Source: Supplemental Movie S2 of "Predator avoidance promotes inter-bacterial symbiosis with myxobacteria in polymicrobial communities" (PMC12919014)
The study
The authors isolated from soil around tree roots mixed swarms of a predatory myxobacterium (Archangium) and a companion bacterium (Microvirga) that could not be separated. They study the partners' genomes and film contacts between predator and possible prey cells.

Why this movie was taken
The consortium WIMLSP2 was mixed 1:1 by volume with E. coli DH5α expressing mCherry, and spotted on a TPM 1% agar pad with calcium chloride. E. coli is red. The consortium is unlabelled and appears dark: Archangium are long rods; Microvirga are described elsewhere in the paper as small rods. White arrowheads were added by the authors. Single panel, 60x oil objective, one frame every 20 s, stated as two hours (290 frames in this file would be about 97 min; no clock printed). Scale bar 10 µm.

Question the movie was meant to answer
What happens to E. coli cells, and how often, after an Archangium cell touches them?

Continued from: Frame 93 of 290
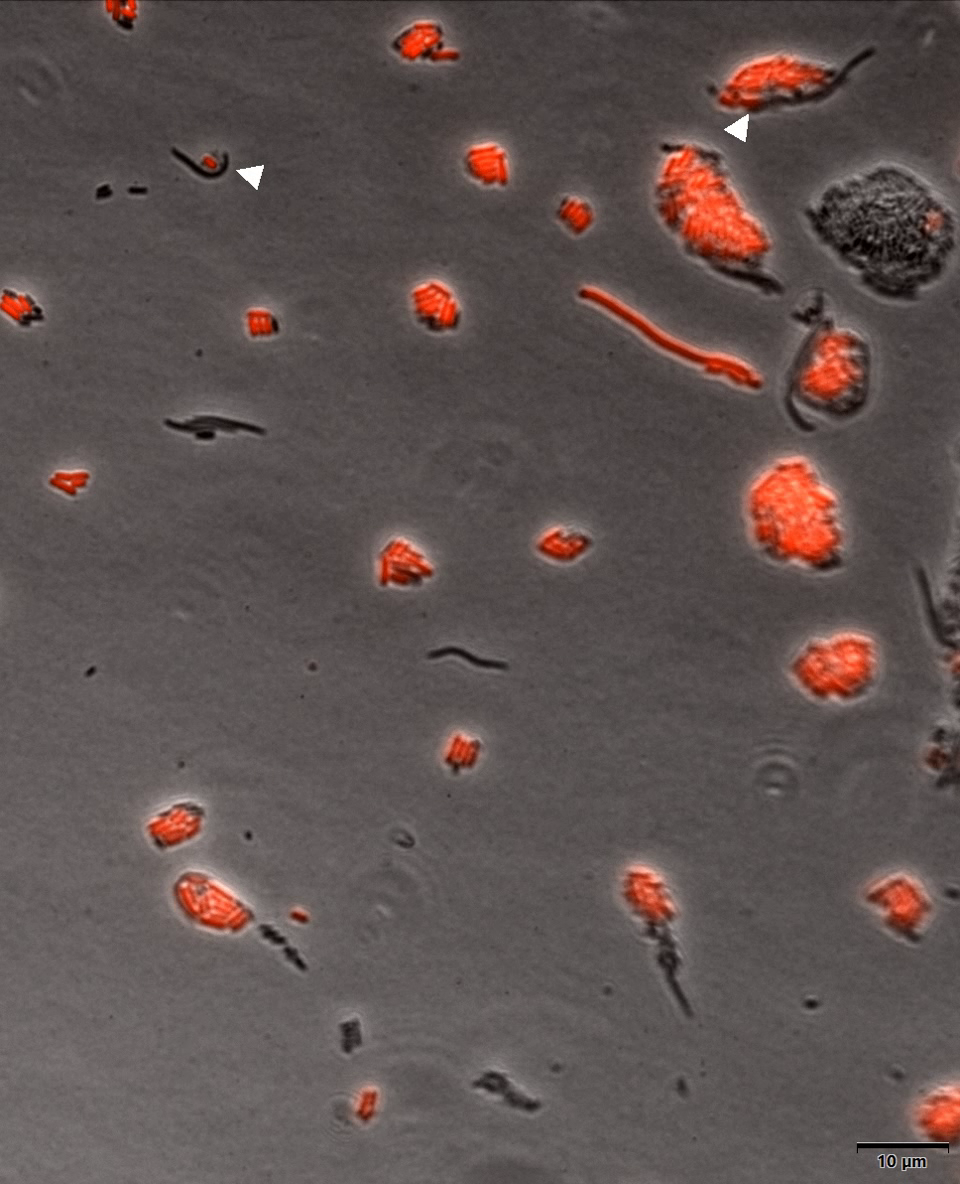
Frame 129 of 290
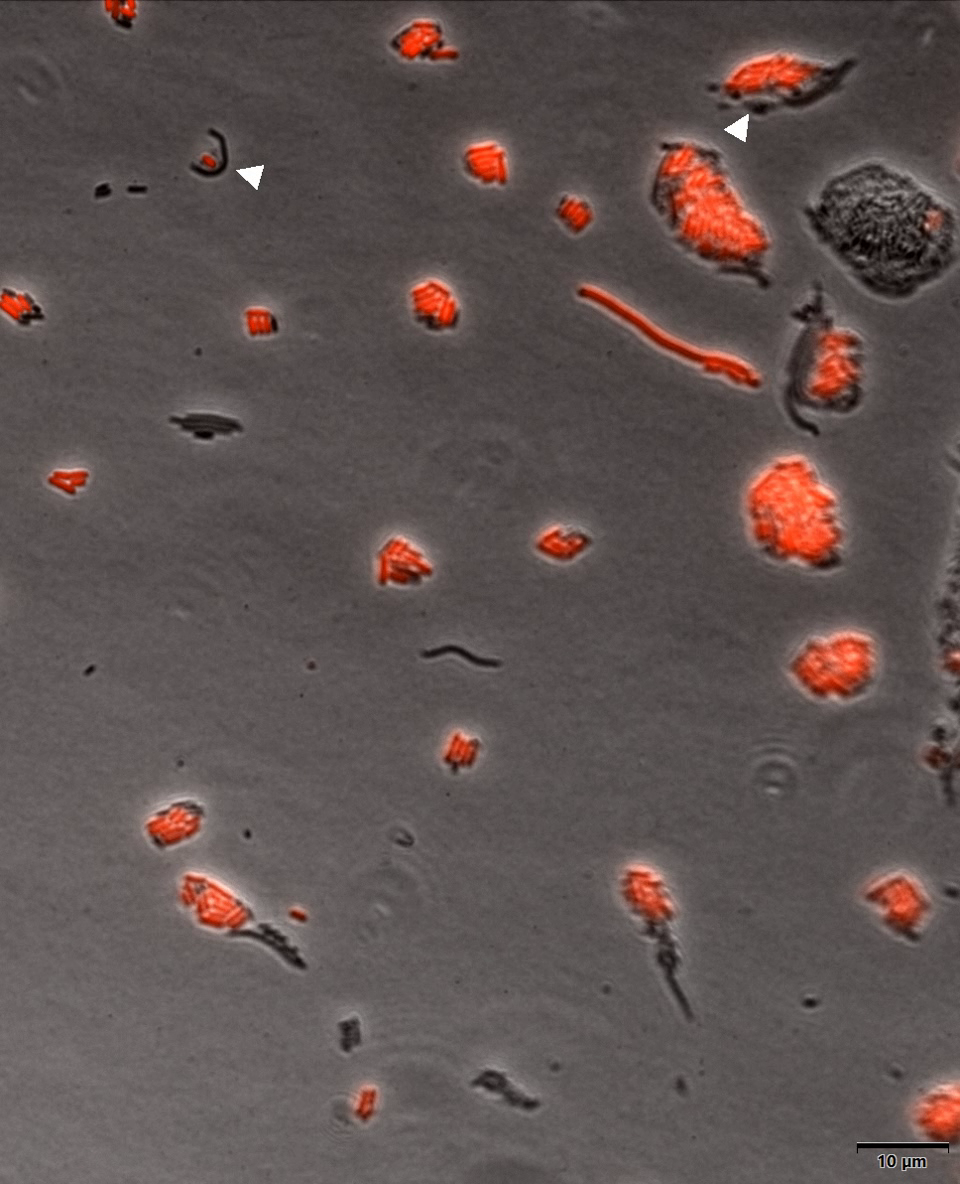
*Archangium* goes on killing prey at four microcolonies. At the upper arrowed one, the last *E. coli* of the lower edge die in two steps, between 1,940 and 1,960 s and between 2,020 and 2,040 s, about two cells' worth each, and prey at the opposite end follow by 2,260 s. Each edge step takes one 20 s interval and leaves short dark bodies, which fits envelope rupture, not displacement. Contact onset is unknown, so the delays cannot be timed.

A rod lies along the flank of the large microcolony, and prey next to it lose mCherry by 2,160 s and again by 2,380 s; pale, granular bodies stay between the rod and the living cells. At the lower left microcolony, peripheral prey disappear between 2,300 and 2,320 s as a rod slides off them, probably by lysis. Beside the filament, rods gather on the filament-facing side and the mCherry core narrows; one loss by 2,400 s is abrupt, but rods may also push or cover prey there.

The lower left rod and the free pair part and rejoin within a few minutes, consistent with reversals. The last arrowed *E. coli* survives after about 2,460 s, although its predator swung to the other side; the filament also stays bright. Isolated groups keep mCherry, which argues against general bleaching.

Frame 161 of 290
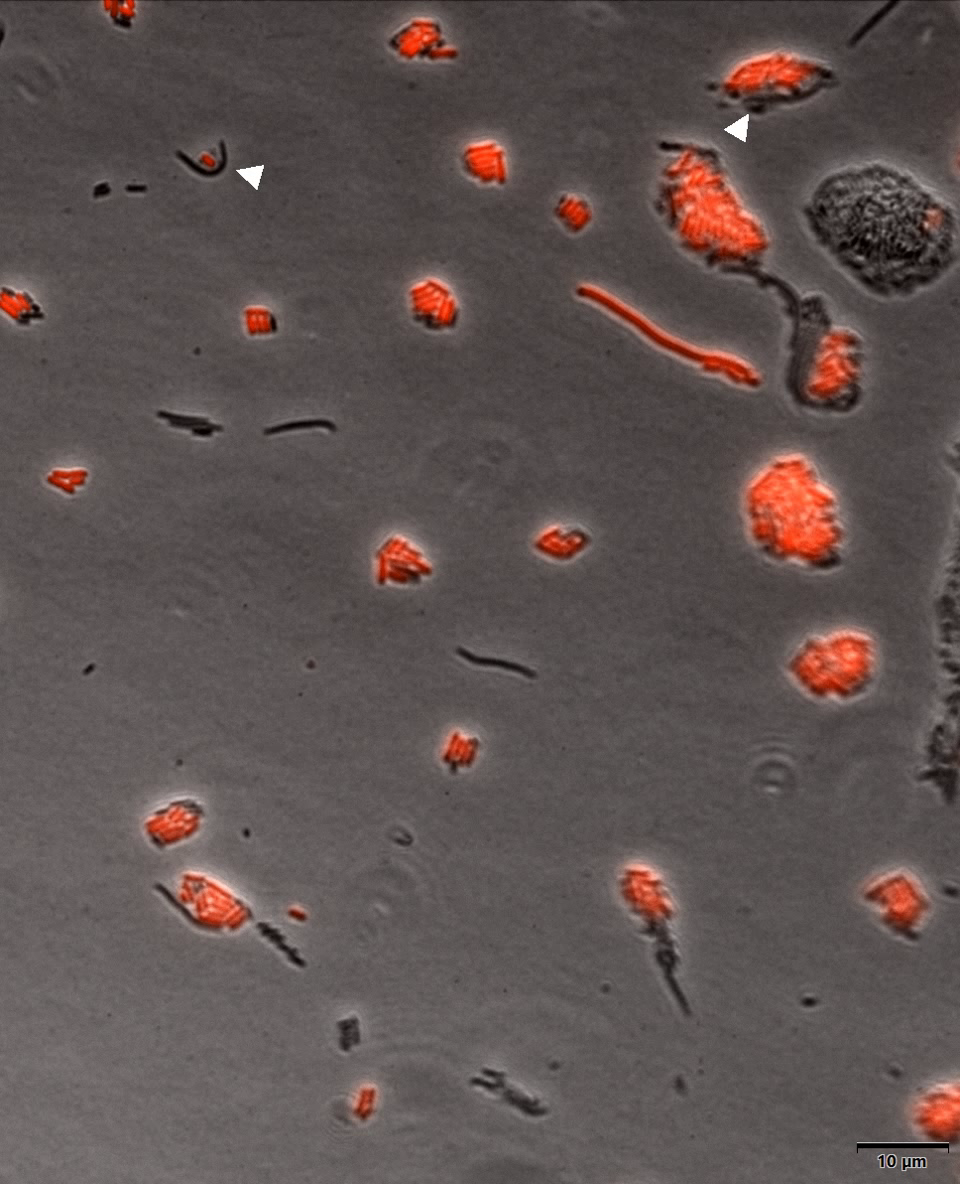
*Archangium* is picking off prey at the end of the large microcolony. A rod lies along that flank, and *E. coli* at its tip lose mCherry between 2,720 and 2,760 s and again by 2,860 s, about three cells in all. The rod then slides away down the margin, and the prey stay dark, so they were lysed rather than covered. At the field's edge the last visible prey of a group empties between 2,560 and 2,580 s; dark bodies stay in its place, so this too is probably lysis.

At the upper arrowed microcolony a rod extends outward for several minutes, then detaches and waits a few micrometres off, while another stays along the emptied edge. Many *E. coli* there still hold mCherry.

Beside the filament, rods repeatedly poke out and withdraw at one end of their microcolony. In the last 100 s rods bridge from its other end to the large neighbour, making a route for new contacts, though the direction of transfer is unclear. The lower left rod shuttles along the microcolony's flank while the short dark cells stay put, consistent with reversals guided by the cluster edge. One free rod is now well separated from its companions.

The last arrowed *E. coli* survives after about 3,100 s, with its predator wrapped around it.

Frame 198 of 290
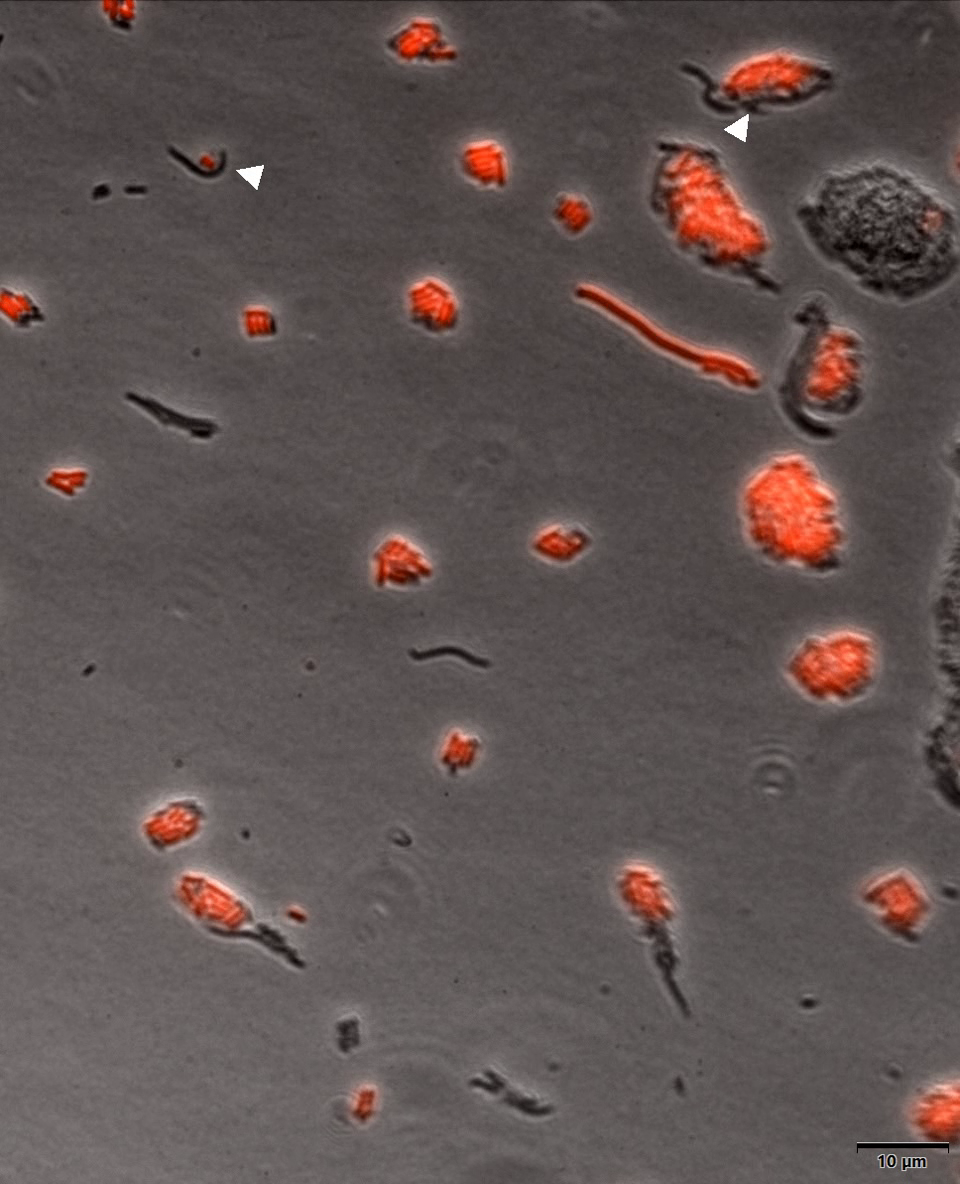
*Archangium* keeps patrolling prey margins over these 740 s and kills only occasionally. About one *E. coli* on the rod-lined edge of the large microcolony loses mCherry between 3,560 and 3,580 s, and another at the lower left microcolony between 3,680 and 3,700 s, just where a rod is gliding along it. Both stay dark, so lysis is the likeliest reading.

At the upper arrowed microcolony the detached rod is gone from view, and a rod, possibly the same one, emerges at the near end within about 480 s. Rods then poke out at both ends in turn, so they probably shuttle along the colony's edge.

The bridge beside the filament breaks within 120 s. Rods shift to the opposite end of their microcolony, extend and partly withdraw, then curl around it; a transfer of predators is not evident.

The solitary rod glides back and forth about 5 µm along one path, as do the repeatedly parting free rods. Reversal therefore needs no prey edge, although an edge may guide it.

The last arrowed *E. coli* still holds mCherry after roughly 3,840 s, and the filament stays intact, so long engagement often fails to cause lysis.

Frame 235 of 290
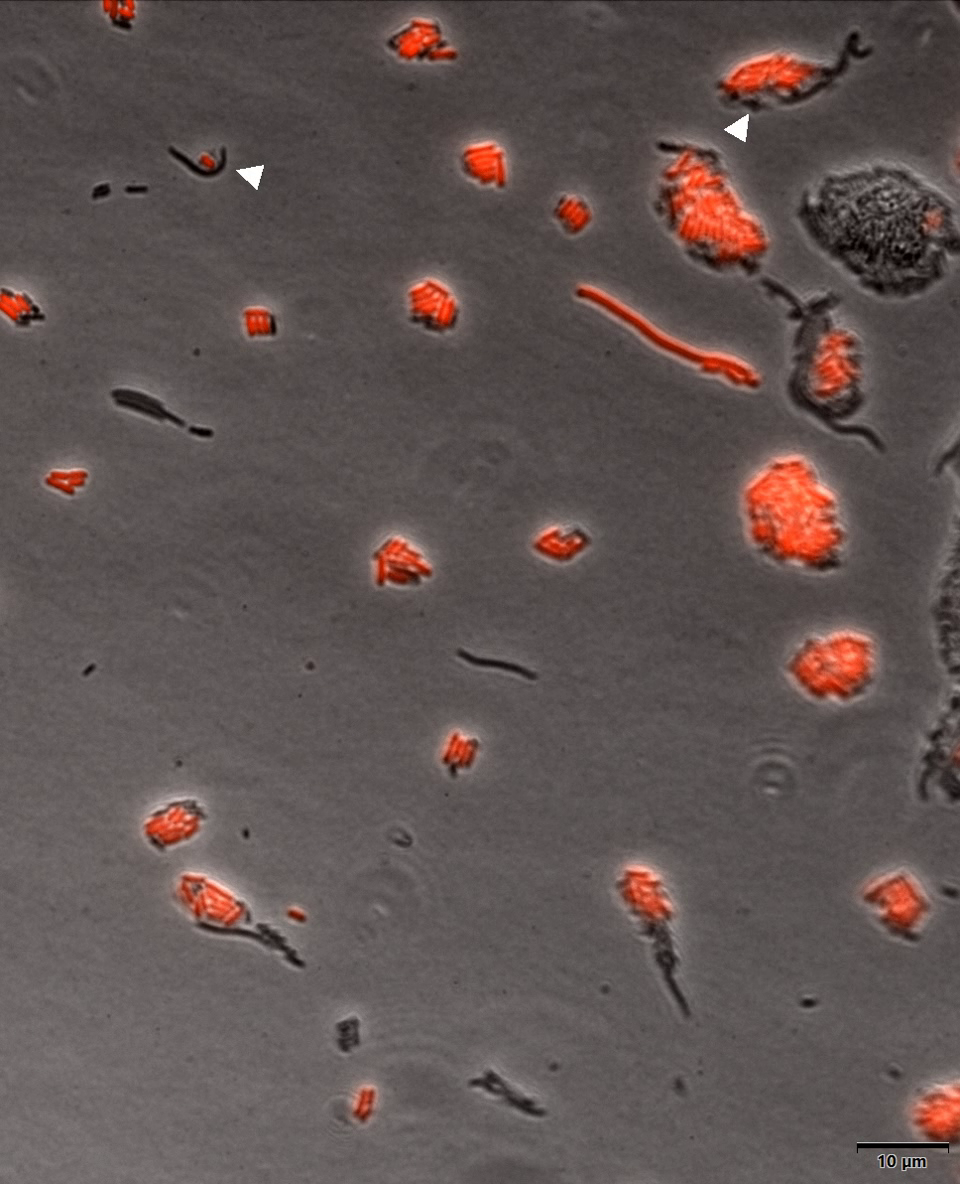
*Archangium* keeps shuttling and moves between prey clusters, with one probable kill in these 740 s. The rod at the upper arrowed microcolony withdraws from one end and comes out at the other within about 260 s, supporting patrol along the margin.

Beside the filament, a rod bridges from the large neighbour to the microcolony within 240 s and its rear clears the neighbour within a further 100 s. That is a transfer between clusters. At the opposite end a rod pushes out, almost detaches, curls back, then emerges again. Rods now wrap this microcolony almost completely, and between 4,540 and 4,560 s about one *E. coli* at its rod-lined corner loses mCherry while its neighbours stay bright; the gap remains as the rods shift, so lysis is likelier than cover.

The solitary rod shifts about 5 µm, returns and sets off again, pausing between moves, and the free pair parts and rejoins twice. Such repeated reversals limit net travel, which may help explain why most isolated prey remain untouched.

The last arrowed *E. coli* keeps mCherry after roughly 4,580 s in nearly unchanged contact, so its survival cannot be blamed on brief engagement. The filament is also intact.

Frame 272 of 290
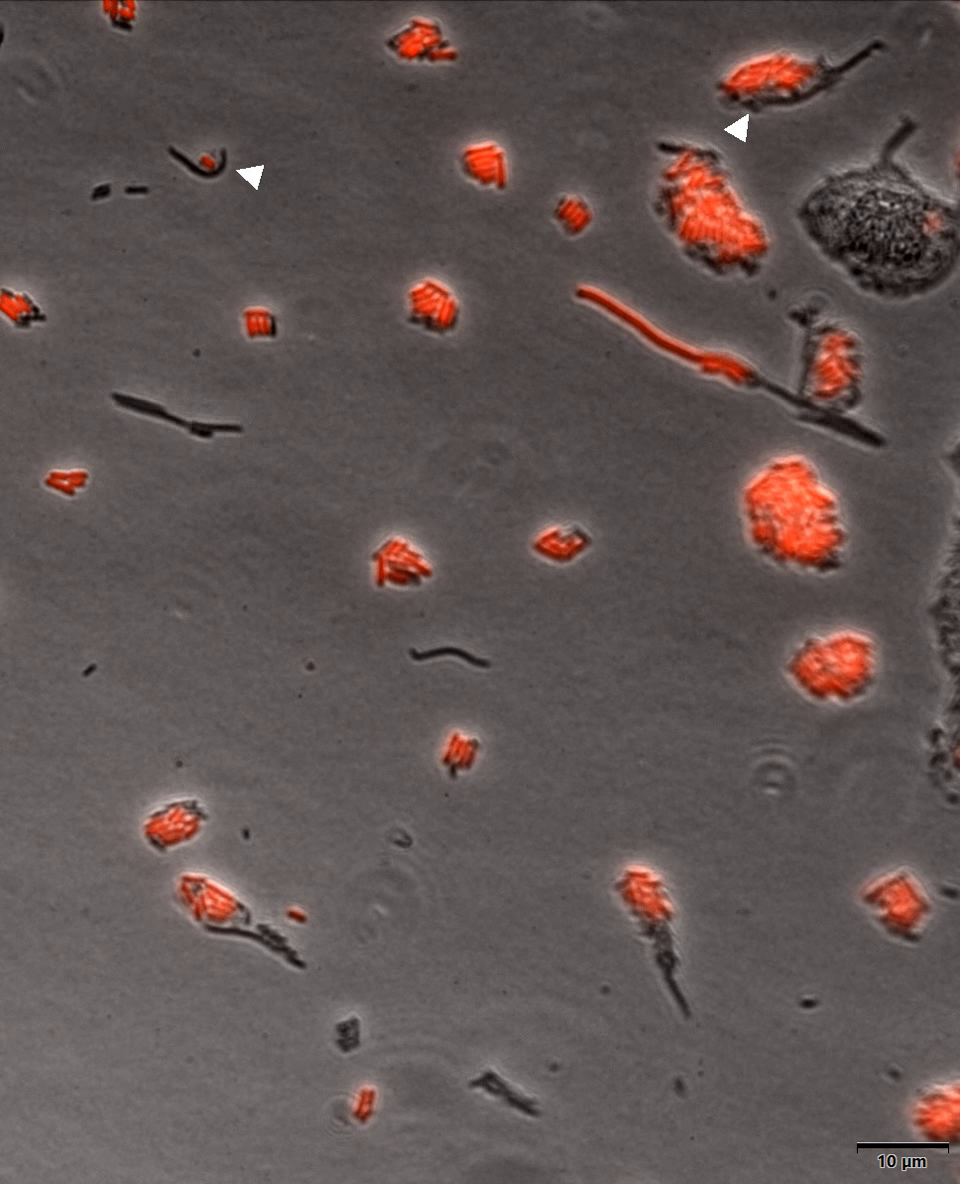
*Archangium* has reopened contact at the *E. coli* filament and has probably killed the short cell at its near end. Rods bundled at the far end of the adjacent microcolony, while another rod briefly bridged from its opposite end to the large dark aggregate. A rod then left the filament-facing flank, met the near end at about 5,260 s and paused there. The terminal short *E. coli* lost mCherry between 5,320 and 5,340 s, 60–100 s into this contact, leaving a dark body; earlier touches may have contributed. By 5,420 s the rod is pushing on along the filament's flank, past prey that are still bright. In *M. xanthus* a predator also pauses on its prey and moves on once it lyses (PMC8460266).

A clear kill comes at the lower left microcolony: an *E. coli* at the end nearest the rod empties between 4,840 and 4,860 s and leaves a pale cell-sized gap. The rod had lain along that flank for many minutes.

A long rod now protrudes from the large aggregate, so this aggregate probably harbours *Archangium* and is not just dead prey. At the upper arrowed microcolony, a curled rod separated, rejoined within a few minutes and then straightened outward. The solitary rod and the free pair continue to reverse.

The last arrowed *E. coli* keeps mCherry after roughly 5,320 s.

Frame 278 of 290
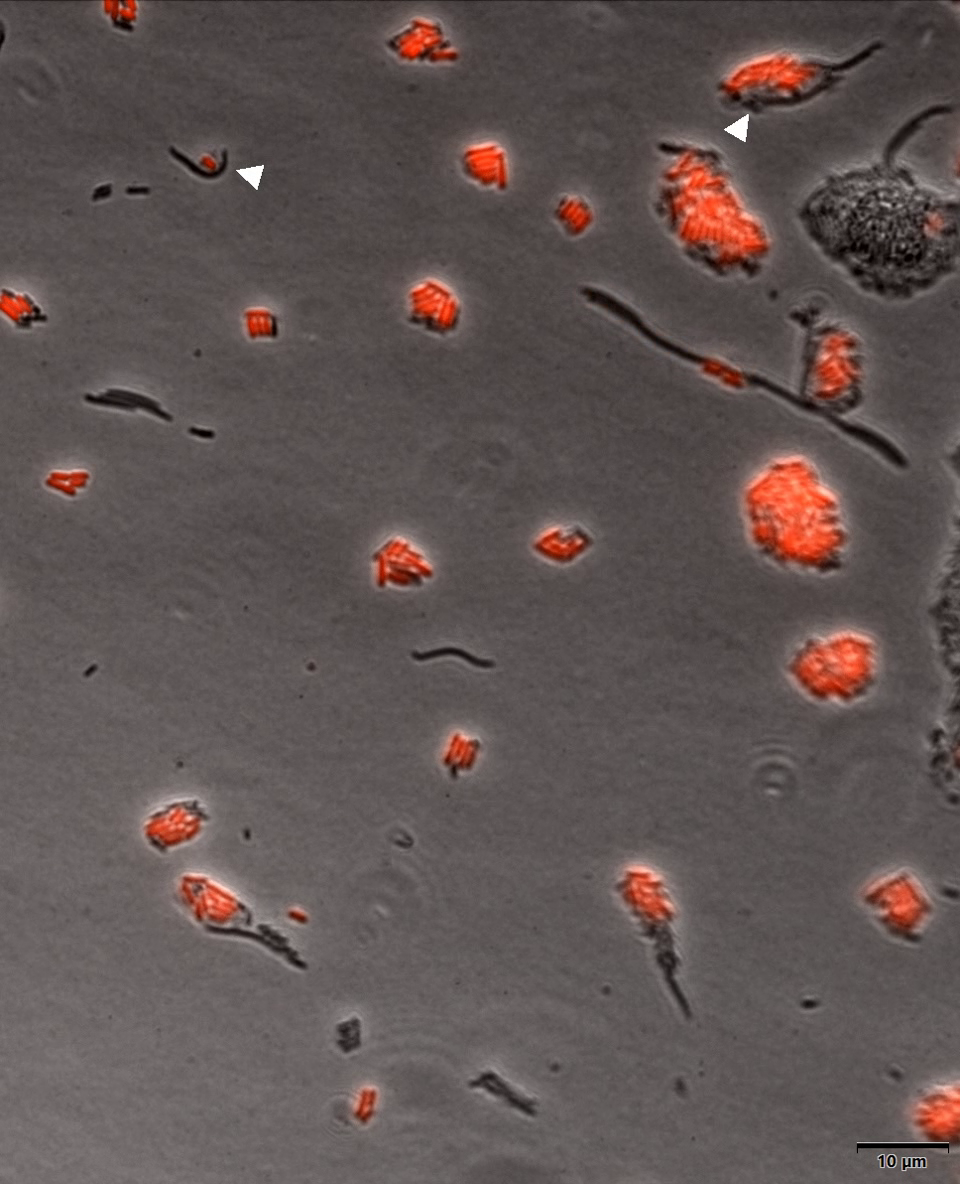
*Archangium* glides the length of the *E. coli* filament and the filament lyses beneath it, in the movie's clearest kill. A rod about 7 µm long slides along the filament's flank from the near end toward the far tip at about 9 µm/min. The filament stays bright to 5,480 s. Then, with the rod's front still 2–3 µm short of the far tip, the tip draws back a little under 1 µm within one frame interval, probably as turgor collapses, and over the next 40 s mCherry fades along the whole length together, including stretches the rod has already left. This fits one undivided cytoplasm draining through a breached envelope, though where the breach opened cannot be seen. A dark body keeps the filament's shape, so the wall was not destroyed at once; its thicker far third is the rod beside the ghost.

Earlier contacts had left the filament intact, so cumulative damage is possible, but this was a long sliding contact. Two short *E. coli* at the junction, which the rod passed, keep mCherry, as do untouched groups, which rules out bleaching.

At the upper arrowed microcolony about one more *E. coli* beside the emptied strip darkens between 5,460 and 5,480 s. The last arrowed *E. coli* survives after about 5,440 s of contact. Elsewhere, a rod extends farther from the large aggregate, and the free rods glide away from a short dark cell.

